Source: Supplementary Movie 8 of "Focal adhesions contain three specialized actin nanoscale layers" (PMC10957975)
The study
The authors use cultured human osteosarcoma (U2OS) cells, wild type or CRISPR knockouts of particular tropomyosin isoforms (proteins that bind along actin filaments), and test what these isoforms do in focal adhesions, the structures that attach the cell to the matrix, and in cell migration.

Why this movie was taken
It is part of the work on microtubules and adhesions. Top row: zoom of a wild-type cell. Bottom row: zoom of a Tpm3 knockout cell (lacking Tpm3.1/3.2). In each row, left is miRFP670-paxillin, marking focal adhesions; middle is EGFP-EB1, marking growing microtubule plus-ends; right is the merge, paxillin blue/cyan and EB1 orange. Cells are on fibronectin-coated dishes, filmed by TIRF microscopy, which shows only what lies close to the dish surface. The printed clock runs from 0 to 60 s; the interval is given as 1 s in the methods but 3 s in the movie description. Scale bars 5 µm.

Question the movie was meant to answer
How do microtubule plus-ends behave at and around focal adhesions in cells with and without Tpm3, and for how long do they stay there?

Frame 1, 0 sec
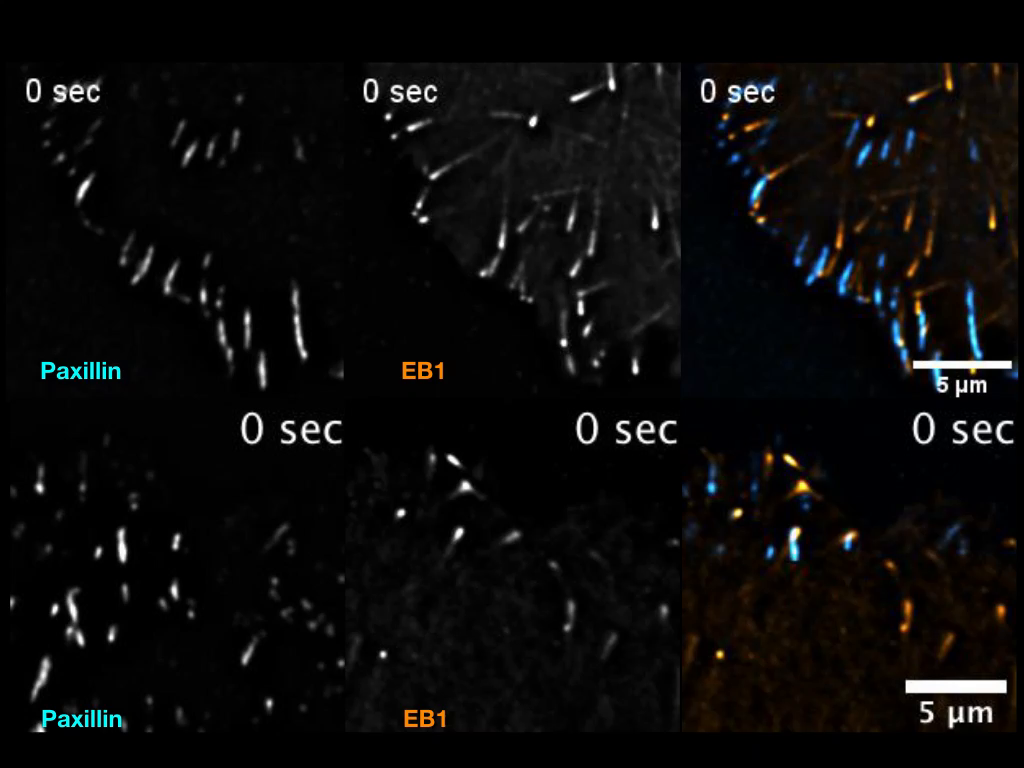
Focal adhesions anchor these cells to fibronectin: integrins bind the matrix, while paxillin and other adaptor proteins link them to actin bundles that pull on them. Tpm3.1/3.2 normally coat some of those filaments and help determine which myosins and other actin-binding proteins can act there. Microtubules also reach adhesions. EB1 binds the newly added, GTP-rich tubulin at a growing plus-end, so a comet marks polymerisation and fades when growth stops. In other studies, KANK and CLASP-containing complexes beside adhesions capture these tips (PMC4995097), and microtubule arrival can promote adhesion turnover (PMC11217342). The movie asks whether losing Tpm3 changes how long growing tips stay there.

In the wild-type cell, elongated adhesions line the edge, roughly aligned with the likely direction of actin pull, and a second group lies further inside. Many comets with trailing tails fan toward the margin, several ending on or beside adhesions; faint EB1 along the microtubule lattice shows the tracks behind them. The knockout cell has more scattered adhesions, many of them small, and fewer visible comets, though TIRF misses tips higher in the cell. Three of its EB1 signals lie at the edge-facing ends of adhesions: one long, one short, and a large one further in. Contact is therefore possible without Tpm3, but one frame cannot separate capture from passing growth.

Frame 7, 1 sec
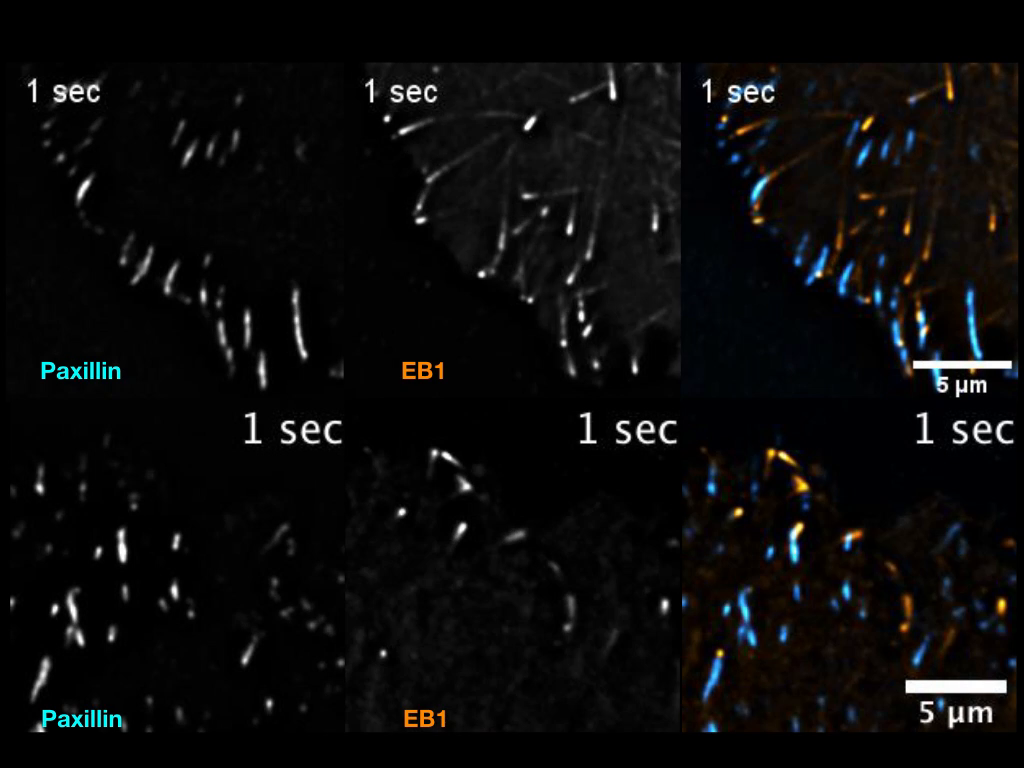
Microtubules keep polymerising in both cells while the adhesions beneath them barely change, as expected when tubulin addition is much faster than adhesion turnover. In the wild-type cell, several EB1 comets advance toward the margin by up to roughly half a micrometre, while other tips already beside edge adhesions hardly move. Those tips may be slowed or captured there, but one interval cannot show dwell.

In the knockout, two tips converge at the protruding edge, one growing outward and one along the margin, so Tpm3 loss has not stopped growth. EB1 still overlaps the outer ends of the long and short adhesions, having shifted only slightly outward, and the spot at the tip of the large inner adhesion is nearly stationary. The inner adhesions newly visible in the merge are not new assembly: the paxillin channel already showed them at 0 s.

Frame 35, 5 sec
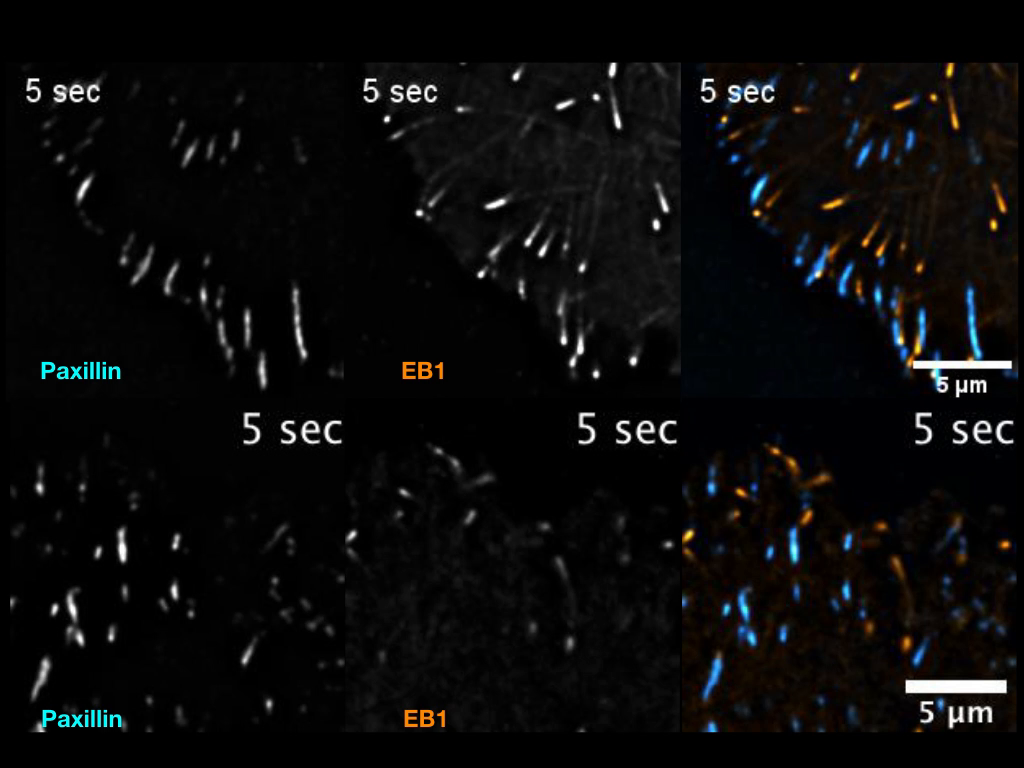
The two cells now begin to differ in how long growing tips stay at adhesions. In the wild-type cell, one EB1 spot has stayed at the outer end of the same edge adhesion since 1 s, and another remains at the margin just beyond the brightest adhesion, while interior comets keep advancing toward the edge. EB1 needs fresh tubulin, so these tips are probably still adding subunits slowly while held, perhaps by KANK/CLASP-type cortical complexes. Other tips slide outward along adhesions lower on the edge.

In the knockout, all three earlier contacts are lost. Tips at the long and short adhesions grow off their outer ends toward the margin, so the slight shift I noted at 1 s was the start of passage rather than capture. The third, seemingly stationary spot fades within about 2 s, by growth arrest or by leaving the TIRF layer. Paxillin is nearly unchanged in both cells, so the adhesions themselves have not disassembled. Weaker retention without Tpm3 fits, but contacts are few.

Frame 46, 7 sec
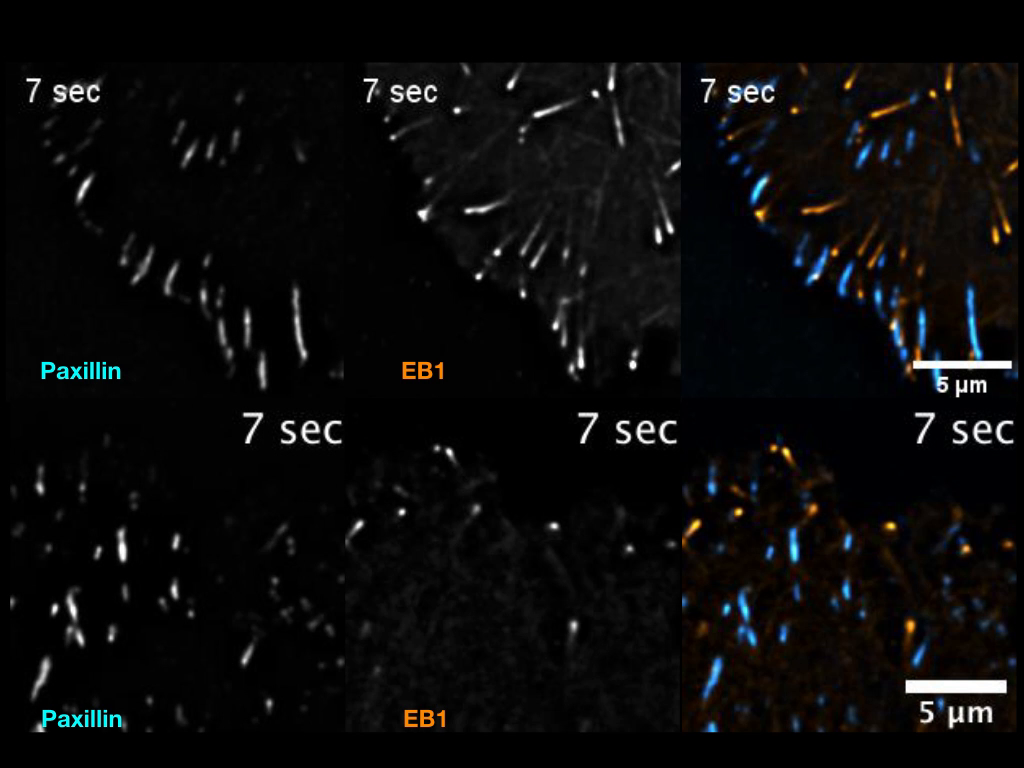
Wild-type microtubules reinforce the retention pattern, though not at every contact. EB1 persists at the outer end of the same edge adhesion, dimmer than before, suggesting slower growth or partial departure from the TIRF layer. Beyond the brightest adhesion, a second tip arrives and its EB1 merges with the spot already held there, so one site can probably collect several microtubules. Another spot stays near the outer end of the long adhesion, but one at its neighbour fades. Meanwhile interior tips advance about 0.7–1.2 µm, fast for 2 s, so absolute dwell times should be read cautiously given the uncertain interval.

Knockout tips mostly keep travelling: the one leaving the long adhesion moves further outward, the one from the short adhesion runs along the margin, and another grows past an oblique inner adhesion. Two tips now sit side by side at the protruding edge, one almost still, where paxillin is only faint. Tips can therefore pause without Tpm3, perhaps simply at the cell boundary. Paxillin is essentially unchanged in both cells.

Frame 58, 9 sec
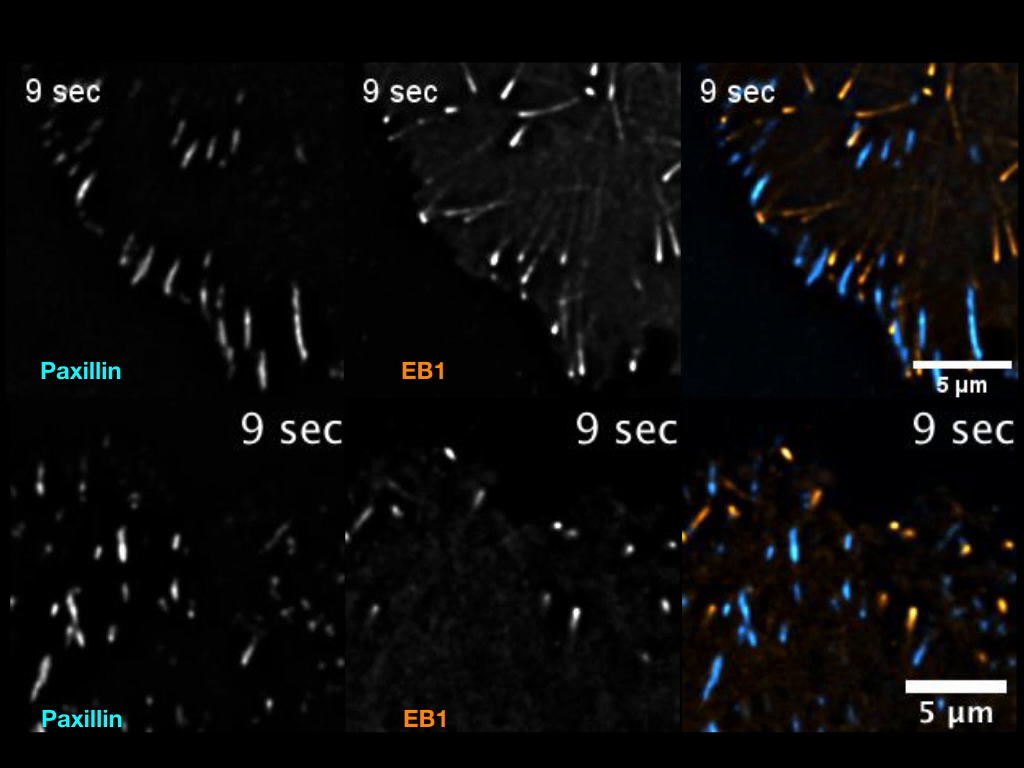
Retention in the wild-type cell proves long but reversible. The tip held at the outer end of the edge adhesion since 1 s loses its EB1 between 7 and 9 s, so it has probably stopped growing or left the TIRF layer, while the adhesion remains intact. Other tips stay near the outer ends of the lower adhesions, and the one beyond the brightest adhesion persists. A comet heading there dims to a lattice trace before arriving, perhaps through growth arrest. Replacement tips reach other edge adhesions, and one reaches the inner group.

Knockout tips both travel and pause: the one from the long adhesion continues outward by about 0.5 µm, and another grows away from the oblique adhesion. At the protruding edge, only one of the two tips remains distinct. Yet two tips near the margin, each beside a small adhesion (one of them very faint in paxillin), move only 0.1–0.3 µm in 2 s, so residence at adhesions is possible without Tpm3. Paxillin is stable throughout, so no contact has yet triggered visible disassembly.

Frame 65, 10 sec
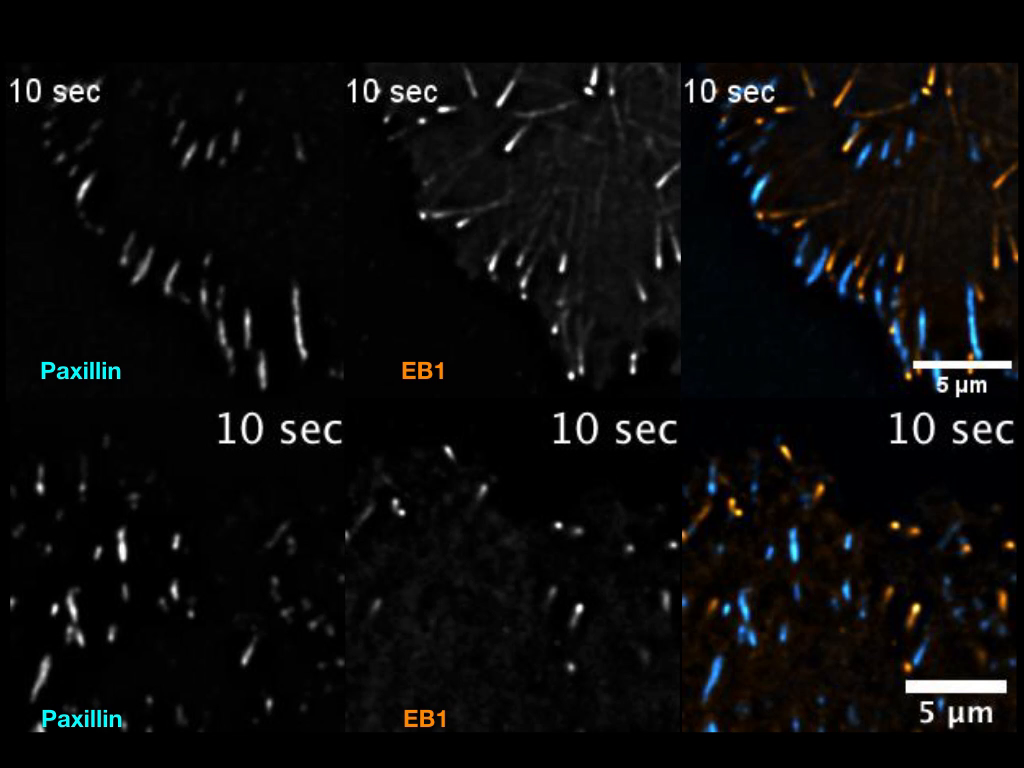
Wild-type adhesion sites keep holding tips while drawing in new ones. At the outer end of the long adhesion, a second EB1 spot appears just behind the one already there, so a second microtubule has probably joined it. Another comet brightens and advances alongside the same adhesion's inner end, suggesting repeated use of this route. The tip beyond the brightest adhesion stays put, and EB1 reappears on a track leading to it. The earlier dimming may therefore have been a pause or a brief exit from the TIRF layer, although a different microtubule could be following. EB1 weakens on some lower-edge adhesions without disappearing.

In the knockout, a tip near the protruding edge grows about 0.4 µm outward, and the tip beyond the oblique adhesion keeps moving away. A new EB1 spot appears at that adhesion's inner end, and a second joins the tip lingering beside the faint small adhesion, while the other small adhesion keeps its own tip. Arrival therefore continues without Tpm3, and two contacts have now lasted several seconds. Adhesion paxillin is unchanged in both cells.

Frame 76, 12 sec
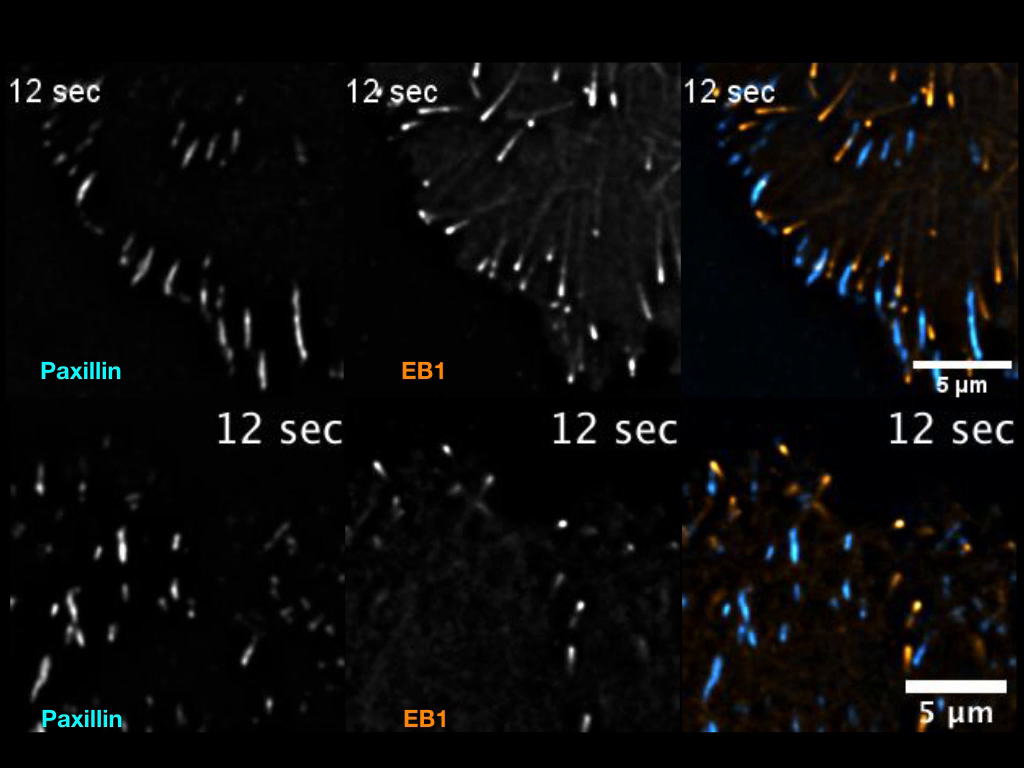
Wild-type microtubules are now using the same adhesions over and over, with some tips staying while others arrive. EB1 persists beyond the brightest adhesion and at the outer end of the outermost edge adhesion. At the long adhesion's outer end, the two spots become one elongated signal: either the tips merged, or one stopped growing. Behind it, the second tip grows roughly 1 µm along the adhesion's flank, supporting the repeated route suggested at 10 s. New EB1 appears on the brightest adhesion and beside a lower one, where it then extends outward, while a neighbouring adhesion loses its spot.

Knockout tips also arrive: one reaches the outer end of a small adhesion in the protrusion, and EB1 lengthens outward alongside the oblique adhesion. Near the margin, the close pair beside the faint small adhesion fades, and another pair is reduced to a single, nearly still spot. EB1 at the other small adhesion dims at 11 s but is back at 12 s, about 6 s after it first appeared. Without Tpm3, then, tips can arrive and stay, although other residences are brief. Paxillin remains stable in both cells.

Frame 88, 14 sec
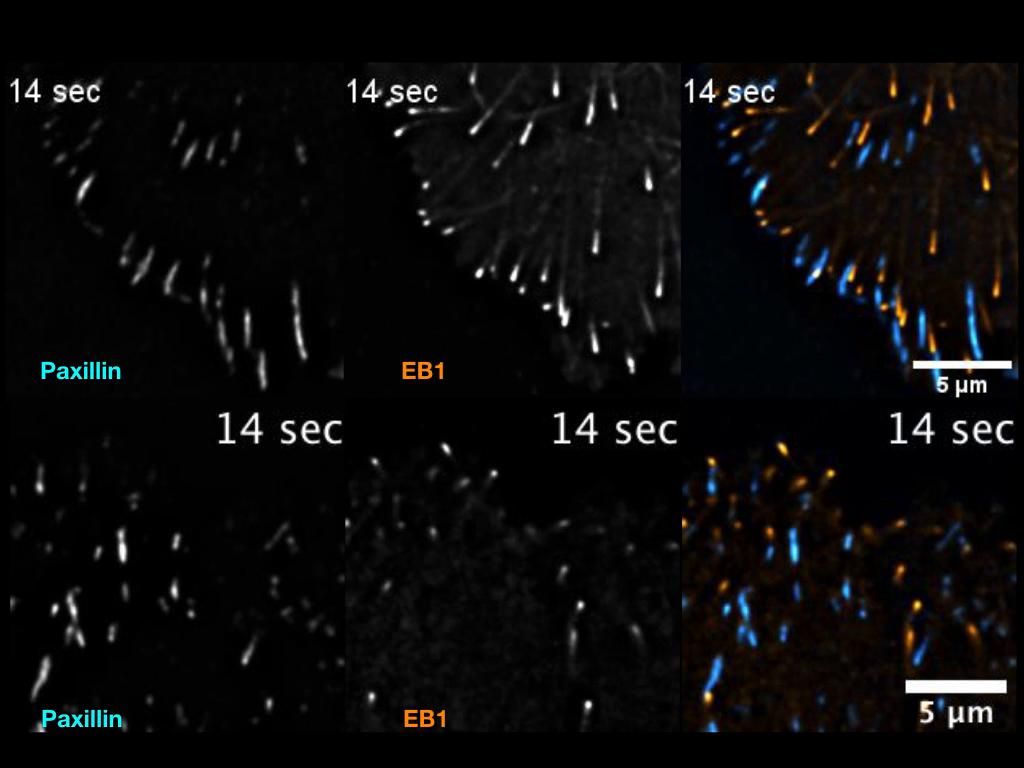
Wild-type microtubules keep converging on adhesions, although individual residences end. EB1 still marks the long adhesion's outer end, but the second tip, growing along its flank, fades before joining it, probably by growth arrest or by leaving the TIRF layer. EB1 also disappears beyond the outer end of one lower-edge adhesion, while at that adhesion's inner end separate spots gather into one bright elongated signal, suggesting that several microtubules meet there. Two spots now sit beyond the brightest adhesion. Deeper inside, a dim spot becomes a bright comet, consistent with renewed growth or entry into the TIRF layer.

In the knockout, the nearly still tip near the margin fades. The tip at the small protrusion adhesion stays for these 2 s but weakens, while another beyond the oblique adhesion holds its position. EB1 newly appears at the inner end of a large adhesion, so delivery continues without Tpm3, and these pauses caution against calling retention absent. Paxillin remains stable in both cells.

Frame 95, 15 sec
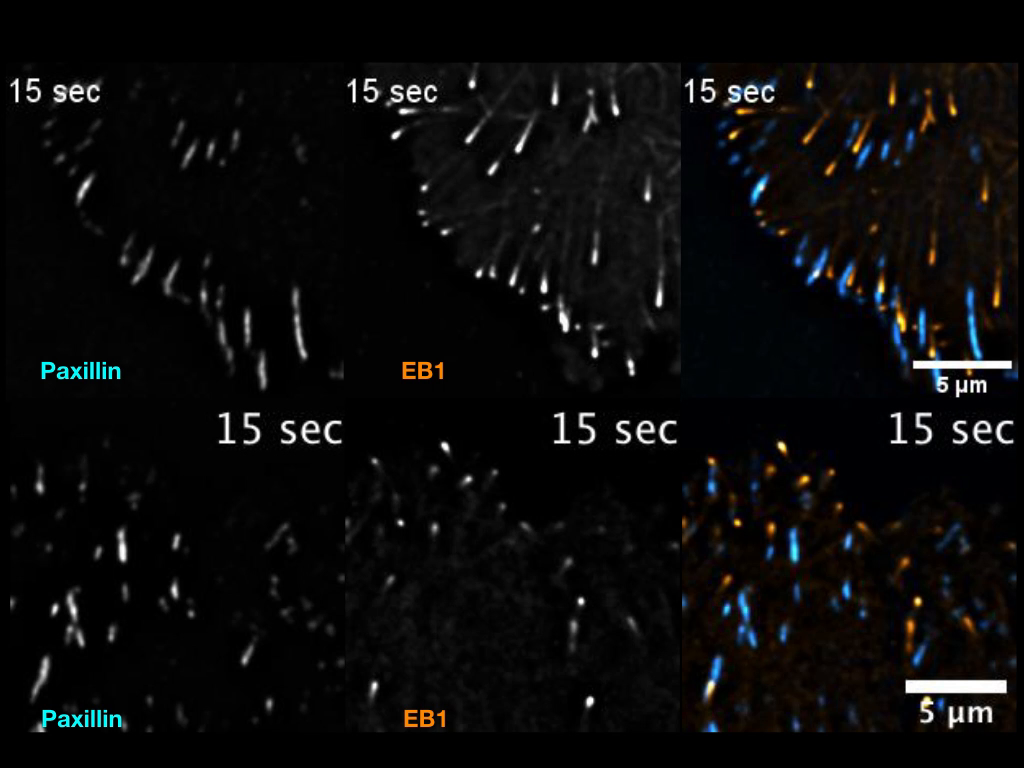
Wild-type adhesions keep holding tips while the traffic behind them continues. Interior comets advance about 0.4–0.6 µm toward the margin, yet EB1 barely moves at the long adhesion's outer end, where it now resolves into two adjoining spots. That favours two tips side by side over the arrest of one that I considered at 12 s. The bright group on the lower-edge adhesion also stays, and a tip brightens over the inner part of a neighbouring adhesion. Deeper in, one EB1 signal splits into two diverging, dimmer branches, probably two overlapping microtubules separating.

In the knockout, the tip at the large adhesion grows about 0.5 µm outward onto it, so this contact is still advancing rather than held. EB1 weakens but persists at the small protrusion adhesion, and the tip beyond the oblique adhesion creeps only about 0.2 µm, so slow tips exist without Tpm3. A new spot appears inside the protrusion, within about half a micrometre of the faint small adhesion where a pair of tips had lingered earlier. Adhesions are unchanged in both cells.

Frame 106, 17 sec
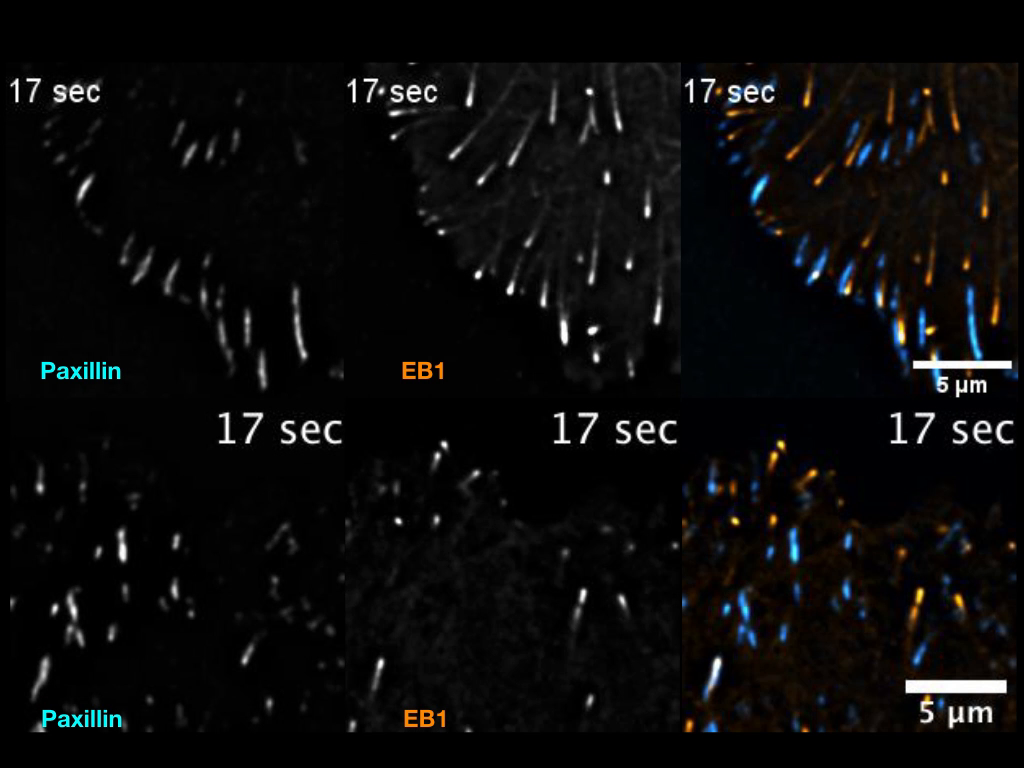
Edge adhesions in the wild-type cell now combine holding with slow onward growth. EB1 stays almost fixed at the brightest adhesion, while the bright group on the lower-edge adhesion moves about 0.5 µm outward along it. My earlier "held" tips there were therefore slowed rather than locked. Other tips reach the outer parts of two neighbouring adhesions, and a bright new one appears beside another, as interior comets advance roughly 0.7–1.1 µm. At the long adhesion's outer end, EB1 has dimmed sharply, so that long residence may be ending.

In the knockout, the tip on the large adhesion grows about 1.3 µm along it to its outer end, with EB1 now spanning most of its length: fast passage so far. Beyond the oblique adhesion, a following comet catches up and merges with the slow tip. Another joins the nearly still tip at the protruding edge, so gathering does not require Tpm3, though both happen away from bright paxillin. EB1 at the small protrusion adhesion is nearly gone. Paxillin is unchanged in both cells.

